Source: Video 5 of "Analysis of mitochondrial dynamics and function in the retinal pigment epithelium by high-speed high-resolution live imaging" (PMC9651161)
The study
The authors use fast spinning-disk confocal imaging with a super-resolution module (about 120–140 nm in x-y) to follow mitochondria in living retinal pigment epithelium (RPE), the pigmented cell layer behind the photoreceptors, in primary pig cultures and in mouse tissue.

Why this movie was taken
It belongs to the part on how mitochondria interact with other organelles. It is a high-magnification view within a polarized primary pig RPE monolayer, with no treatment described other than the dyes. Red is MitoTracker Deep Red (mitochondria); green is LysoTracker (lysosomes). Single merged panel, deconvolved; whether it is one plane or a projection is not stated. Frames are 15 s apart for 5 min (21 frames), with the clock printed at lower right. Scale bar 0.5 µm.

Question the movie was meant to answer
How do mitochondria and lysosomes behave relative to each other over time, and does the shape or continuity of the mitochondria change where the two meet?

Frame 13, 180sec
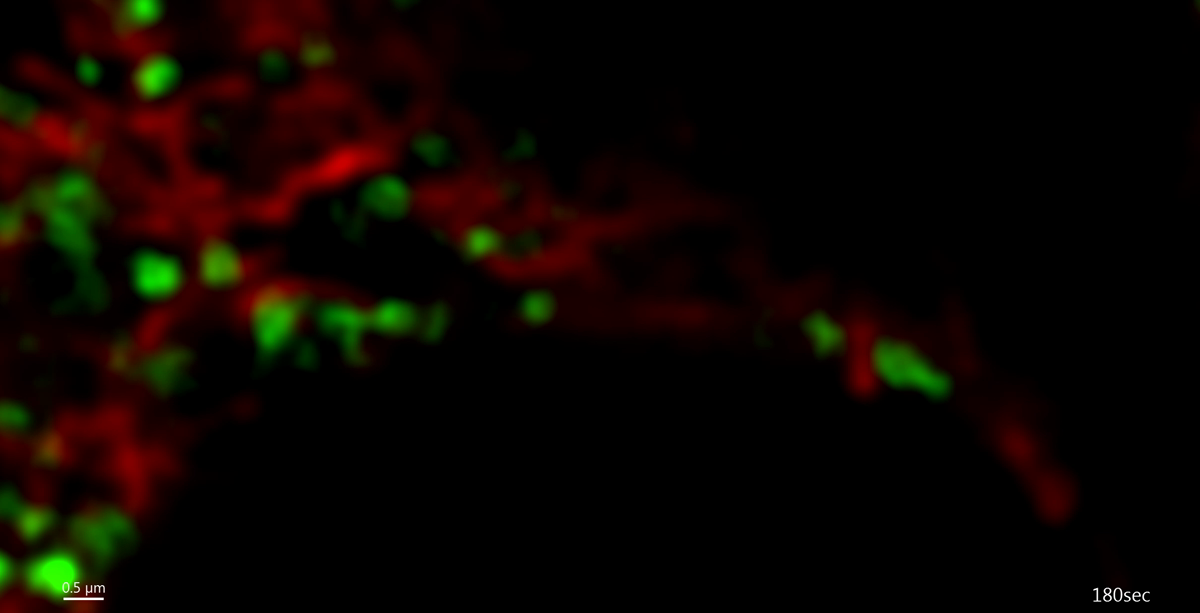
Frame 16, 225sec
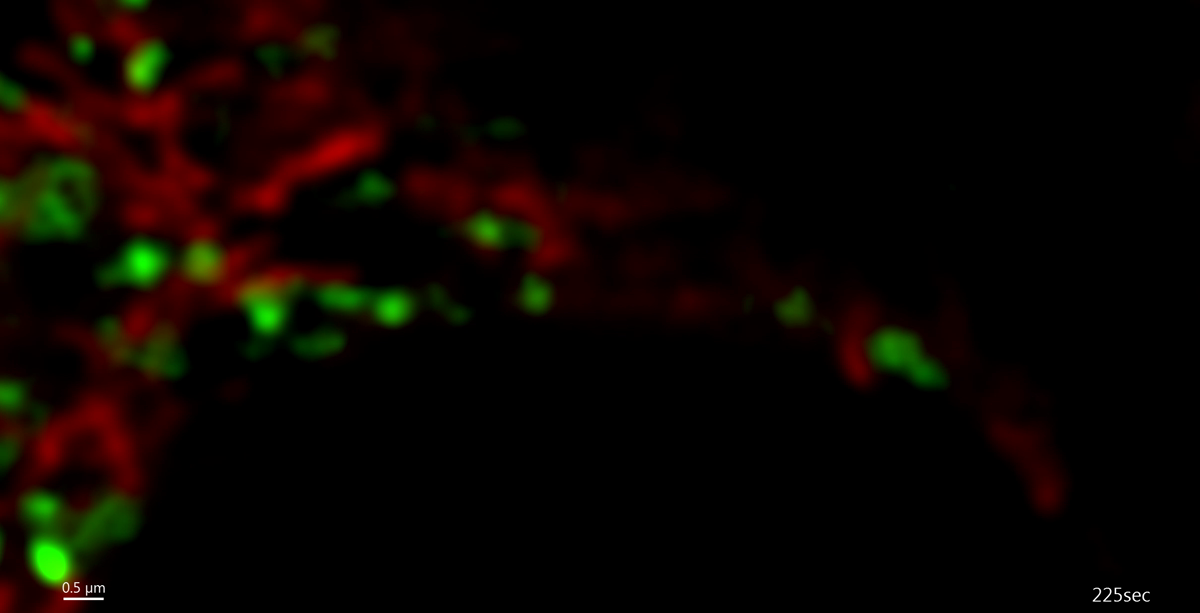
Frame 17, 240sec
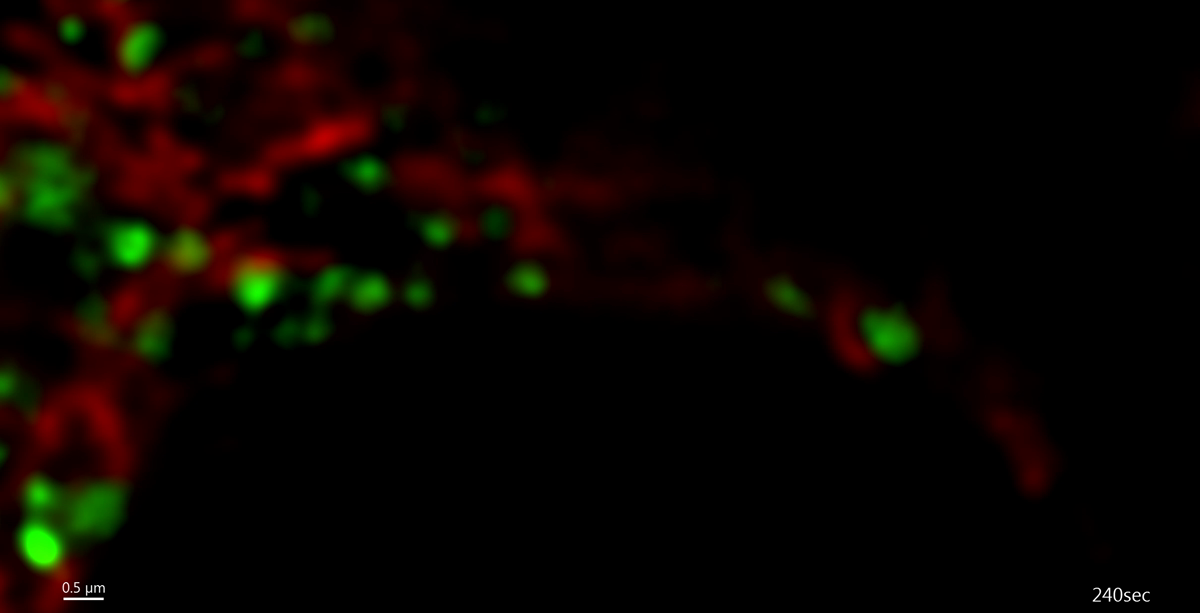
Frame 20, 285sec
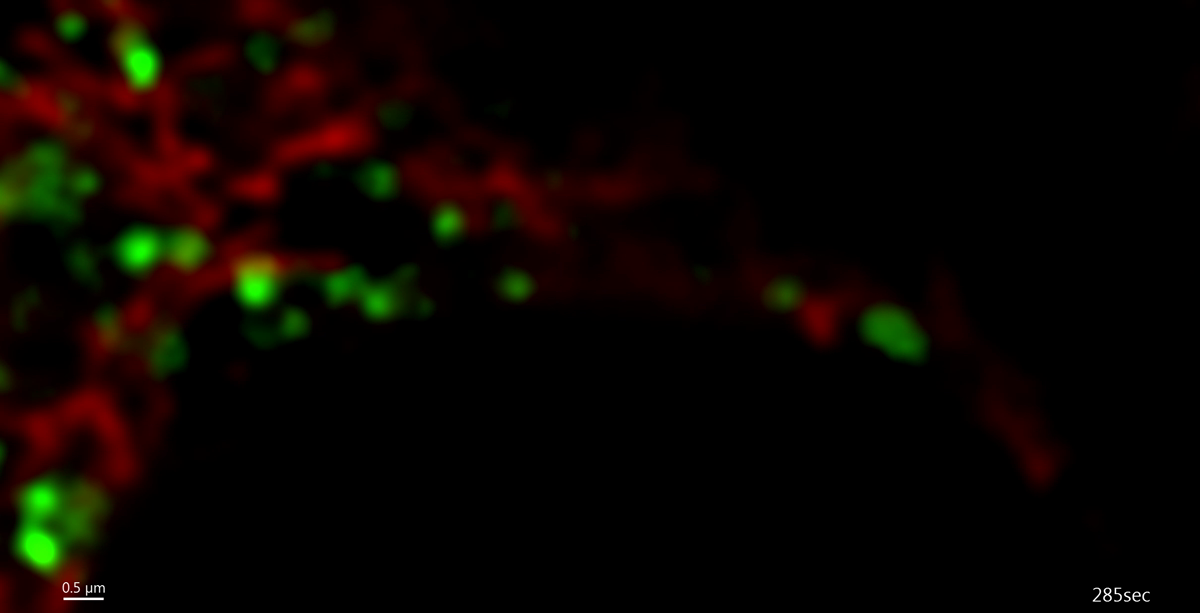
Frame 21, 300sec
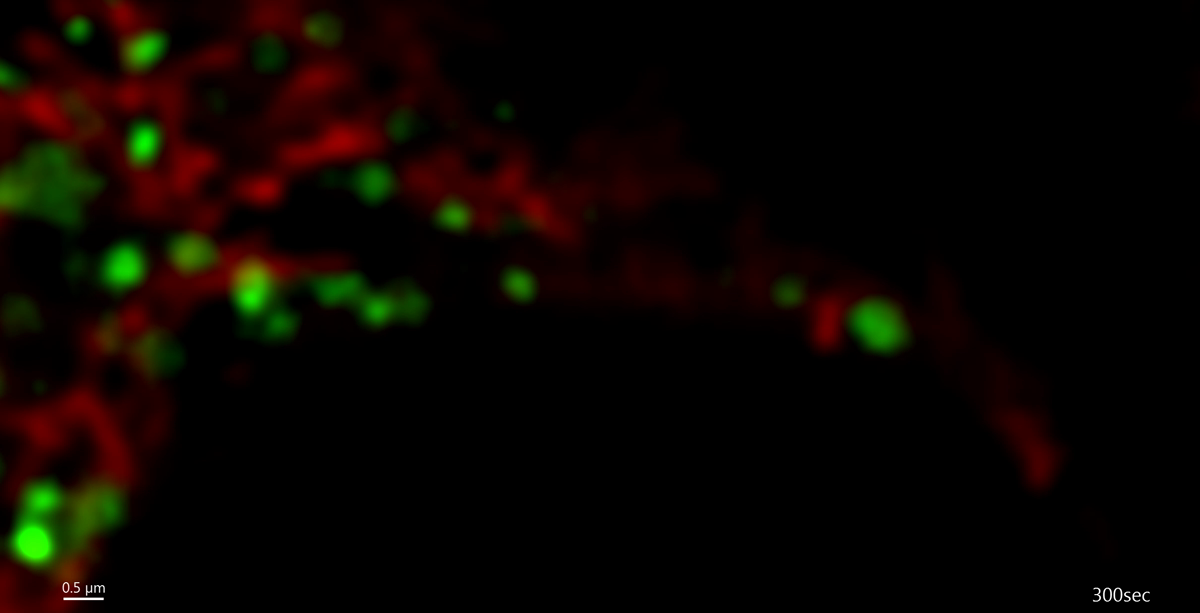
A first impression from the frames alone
A mitochondrial loop opens in the same 15 s that two lysosomes draw together at it, and stays open after they part. Frames: the loop floor is continuous at 165-180 s and broken from 195 s. In that interval the two lysosomes at the loop become one elongated outline beside the gap. They are two bodies again by 240 s, yet the gap is still visible at 300 s. Known: in other cells lysosome contacts can mark mitochondrial division sites. Inference: two lysosomes closing on one tubule may mark or mechanically load a division site, or division may free the tethers that held them apart. At 15 s sampling the order of the two events is unknown, and a limb rotating out of focus remains possible.

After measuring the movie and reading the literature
Mitochondrial loop opens beside two converging lysosomes
In a living retinal support cell, one small mitochondrial loop opens just as two lysosomes beside it briefly share an outline, but this happened once, only 1 of 20 such lysosome meetings came with an opening, and the paper already marks this event in its Figure 4C.

What speaks against a link comes first. The tests that would show division, or a causal role for lysosomes, need z-stacks and division markers and cannot be run here. The tests that could be run lean against a link. Among 20 lysosome mergers close to mitochondria in this movie, one, this pair, had an opening within 0.7 µm and one frame. A higher threshold gave 0 of 14, but misses the dim partner. Of two openings found by the same scan, one had a merger; the other is a hook that looks like a shape change. The same two bodies, as far as they can be followed, also shared an outline during the first 30 s.

The opening itself is clear. Up to 180 s the floor of the loop carries up to nine tenths of the signal of its weaker limb. At 195 s this is a third, and at 210 s about a tenth. Frame brightness does not change, and the large frame shifts come later. Two ends then move apart. This would fit division. However, edges at the loop become 15% less sharp at that step and stay so, while four other regions do not. By 300 s the gap is shallow again. A limb leaving the focal plane is therefore a serious rival, and I put division at only 50%.

The lysosomes do come together and part: 0.7 µm apart until 165 s, 0.52 at 180 s, 0.29 at 195 s, 0.71 at 240 s. Their outlines join one frame before the gap appears, so the first reader's 'same 15 s' needs correcting. The gap lies 0.4 µm from the pair's centre and holds no lysosome signal. A mitochondrial limb lies between them before and after. Contact, cause and direction are all untested.

The source paper already presents this event: the caption calls it fission, and Figure 4C puts arrows on this gap, with the elongated lysosome outline visible. Its text says lysosome interactions precede fission. The pairing is not described in what I read. In HeLa cells, lysosomes mark 43 of 73 mitochondrial divisions, and lysosomes tether for about a minute, with mitochondria marking 86 of 97 partings. What is left as new is the timing of one pairing beside one opening, in one movie without a lysosome-labelled replicate. I score it low.

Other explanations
(a) A limb tilts or slides out of plane without division, about 40%. For: sharpness falls 15% at the loop only, hole already flattened at 180 s, gap shallow again at 300 s. Against: both ends remain bright, neighbouring regions unchanged. Untested: z.
(b) Lysosome convergence marks or loads the opening site, about 15%. For: joined outline one frame before the gap. Against: no green in the gap, 0.4 µm offset, 19 of 20 mergers without opening.
(c) The opening lets the lysosomes come together, about 15%. For: red limb lies between them before and after. Against: approach starts one frame earlier.
(d) The lysosomes fuse then split, under 10%: two unequal bodies at the old spacing return by 240 s.
(e) Whole-frame drift, bleaching or saturation, under 3%.
(b) to (d) concern the link and overlap with division or tilt.

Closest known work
Nearest: PMC9651161 (source, opened in passages plus Figure 4 and supplement): same event, called fission. Left as new: only that two lysosomes share an outline around the opening, in 1 event.
PMC9437119 (opened): HeLa lysosomes tether about 62 s and part without fusing; mitochondria mark 86 of 97 partings; model couples Rab7 and Drp1 steps through Mid51/Fis1. Same: meet-and-part beside a mitochondrion (here joined 180-225 s). Differs: passages read do not time a lysosome pairing against a single division.
PMC8429648 (opened): lysosomes at 43 of 73 HeLa mitochondrial divisions, ER at 73 of 73. Same class of event; no pairing in passages read.
PMC9314359 (opened): light-forced contacts induce fission beside one lysosome.
PMC6209448, tried as Wong 2018: not in the open collection, unread.

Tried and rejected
Whole-frame focus, bleaching and drift: rejected; local tilt is NOT rejected. Loop signal conservation: uninformative. First merger test demanded the gap in the same step and found 0 of 19 and 0 of 16, missing the known case; repeated with a one-frame tolerance, it found the known case, 1 of 20. The 44% outline-sharing figure (277 of 625 detections) uses a loose criterion that can split one body into several peaks, so I lean on the merger count instead. Second opening at frame 20: the hook by the right-hand lysosome, which looks like a shape change, with no merger. No replicate in movies 2-4.

